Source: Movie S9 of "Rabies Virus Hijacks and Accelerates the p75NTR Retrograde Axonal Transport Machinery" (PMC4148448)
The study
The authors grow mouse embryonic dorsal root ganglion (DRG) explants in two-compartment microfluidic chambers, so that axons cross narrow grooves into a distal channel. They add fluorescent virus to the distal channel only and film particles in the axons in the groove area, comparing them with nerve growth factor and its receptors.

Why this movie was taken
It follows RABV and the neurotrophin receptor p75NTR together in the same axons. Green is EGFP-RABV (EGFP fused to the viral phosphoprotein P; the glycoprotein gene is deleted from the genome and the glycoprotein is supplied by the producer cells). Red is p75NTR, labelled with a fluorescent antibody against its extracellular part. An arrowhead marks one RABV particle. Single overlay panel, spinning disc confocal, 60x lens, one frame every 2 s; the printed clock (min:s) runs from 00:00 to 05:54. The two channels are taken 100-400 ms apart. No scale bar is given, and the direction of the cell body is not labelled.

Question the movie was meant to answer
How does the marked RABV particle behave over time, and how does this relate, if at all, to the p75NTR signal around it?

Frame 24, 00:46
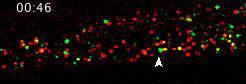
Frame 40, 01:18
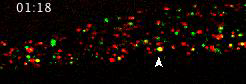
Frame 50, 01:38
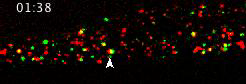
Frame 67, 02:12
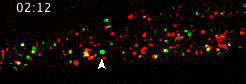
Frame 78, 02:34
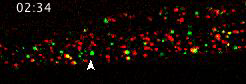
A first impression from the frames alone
The marked virus gains p75NTR while paused, waits about 30 s, runs with it, and loses processive transport around the time it loses the signal. The frames and frame-by-frame notes show a stationary virus that is receptor-poor at 00:52 and double-positive from 00:56. It departs with the receptor signal at about 01:26, makes its only long run to 01:38, and stays double-positive to 02:04. Because overlap began at rest, the order is clear: receptor arrives, a delay follows, then joint departure. Inference: a p75NTR endosome may dock or fuse with the virus carrier and motors engage only later, so recruitment of an adaptor or dynein could be limiting. The run had already slowed before the receptor was lost, so loss cannot simply be the cause of stopping. One particle shows only order, not cause.

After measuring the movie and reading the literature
Paused rabies virus joins a passing virus carrier
In one movie, a stalled rabies virus spot was joined by a moving spot that already held virus signal and the p75 receptor; they sat together for about half a minute, moved together, and came apart, leaving a receptor-free virus spot that soon stopped.

This is one event, seen in 1 of 3 movies that have a p75 channel. Whether the two carriers were linked, whether they fused, and what started the run cannot be tested here.

A rabies virus in a sensory axon can sit still while other cargo streams past. The marked one sits for nearly a minute and then gains a receptor signal at frames 28-30 (00:54-00:58). Both rest at x about 160 until frame 43 and leave at frame 44 (01:26), a wait of about 28-30 s. They run 48 px in 14 s, creep 14 px in 26 s, and the receptor signal leaves at frame 64 (02:06). The overlap lasts 35 frames; shifted tracks reach at most 18. The first reader's sequence is confirmed.

The arriving receptor carrier is itself green. It approaches as a second spot in the green channel, greener than typical red puncta. When it joins, green at that site about doubles, to the level seen when another double-positive carrier merely passed over the virus at frame 25. At frame 64 two green spots come out; only one carries red. So 'one virus gains and loses a receptor' is too simple: two virus-signal carriers were together and then came apart.

I tested whether each kept its brightness, and the result went against a clean exchange-free ride. Both spots were brighter afterwards, sums did not balance, and a control spot varied widely. Temporary fusion followed by fission remains a real rival. The Methods also mention subtracting the time-average image for analysis, which, if applied to this movie, would dim resting spots.

The proposed mechanism is only partly supported. An arriving p75 carrier is seen; delayed motor recruitment is not tested. Losing the receptor did not stop the virus, which was already slow and crept on before settling. Of 14 contacts with this virus, only this one led to a run, but the other 13 lasted 1-3 frames. Of 14 longer overlaps at other resting spots, 12 produced no more than 3 px of movement, though that tracker also missed the marked event. A third, red carrier meets the pair exactly as it splits, which may be coincidence.

Neither S7 nor S8 showed the full sequence (0 of 2). The source already states the core in the S9 caption and Discussion, and suggests several virions per p75 endosome. Figures 5, 7, 8, 9 and S4 do not plot the wait or the split. What remains is a sharper reading of one reported event.

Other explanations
1. Temporary fusion, then fission (about 0.25). For: one compact spot for 35 frames; A and B both brighter afterwards, as if content had been redistributed; the authors say 'merge'. Against: A comes out with almost no red.
2. One virus gains and loses p75, with no second virus (caption and first reader taken literally; about 0.05). Against: B's own green before joining, the green rise, two green spots at the split.
3. Coincident overlap in neighbouring axons (about 0.07). Against: shift-null maxima 18 and 7 frames against 35, and shared movement. Not fully excluded.
4. Crosstalk, display or processing artefact (about 0.03). Most bright red puncta have little green. The Methods say analysis used subtraction of the time-average image to remove stationary signal. If applied to this movie it would dim long-resting spots, including late A, and stationary receptor. It does not easily explain the joining, because before and after were compared at the same site.
5. Identity swap, the arrow following a different virus after the split: not separable from 1 by brightness; included there.
Separate causal rival: receptor arrival triggers departure. Unsupported rather than disproved. Of 14 contacts with A (3 early, the joining, 10 late), 1 was followed by a run; the other 13 lasted 1-3 frames, so they test only brief contact. Of 14 automatically found receptor overlaps of 6-11 frames at other stationary spots in S9, S7 and S8, 12 gave net movement of 3 px or less, one 5 px, one 18 px (the unresolved S7 crossing). Paused-frame departures: S9 27/216 with red against 85/1313 without; S7 6/135 against 42/1098; S8 1/19 against 53/1360. Mixed, and from a tracker that mislinked the marked event.

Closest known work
PMC4148448 (source; passages and five figures opened) is the nearest: same movie, arrival, joint movement, pause after loss, and 'merge'. What is left as new is the wait, the second virus signal in the arriving carrier, and the two-spot separation.
PMC6070286 (passages opened): retrograde RABV P-mCherry particles; cites the source for p75; no merge or split in the passages read.
PMC5811214 (passages opened): TrkA endosomes in axons, stationary or running; no virus.
Openings only: PMC9882315 (fungal organelles hitchhiking on endosomes), PMC4963122 (RABV-G virions entering DRG neurons), PMC4735336 (NGF tracking in DRG axons).

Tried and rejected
- Brightness as proof that A and B kept their identities: withdrawn after the clipping-aware fit.
- Automatic green tracker: mislinked the incoming carrier to A and missed the marked event; its counts are given but not relied on.
- Site-based detector: recovers the marked event at frame 28; its other two S9 hits are a spot already double-positive (208,49) and one in the arrowhead region (90,61).
- S7 near frame 85: several particles crossing and apparent whole-frame jumps; left unresolved.
- Channel lag as the cause of overlap: cannot explain overlap at rest.

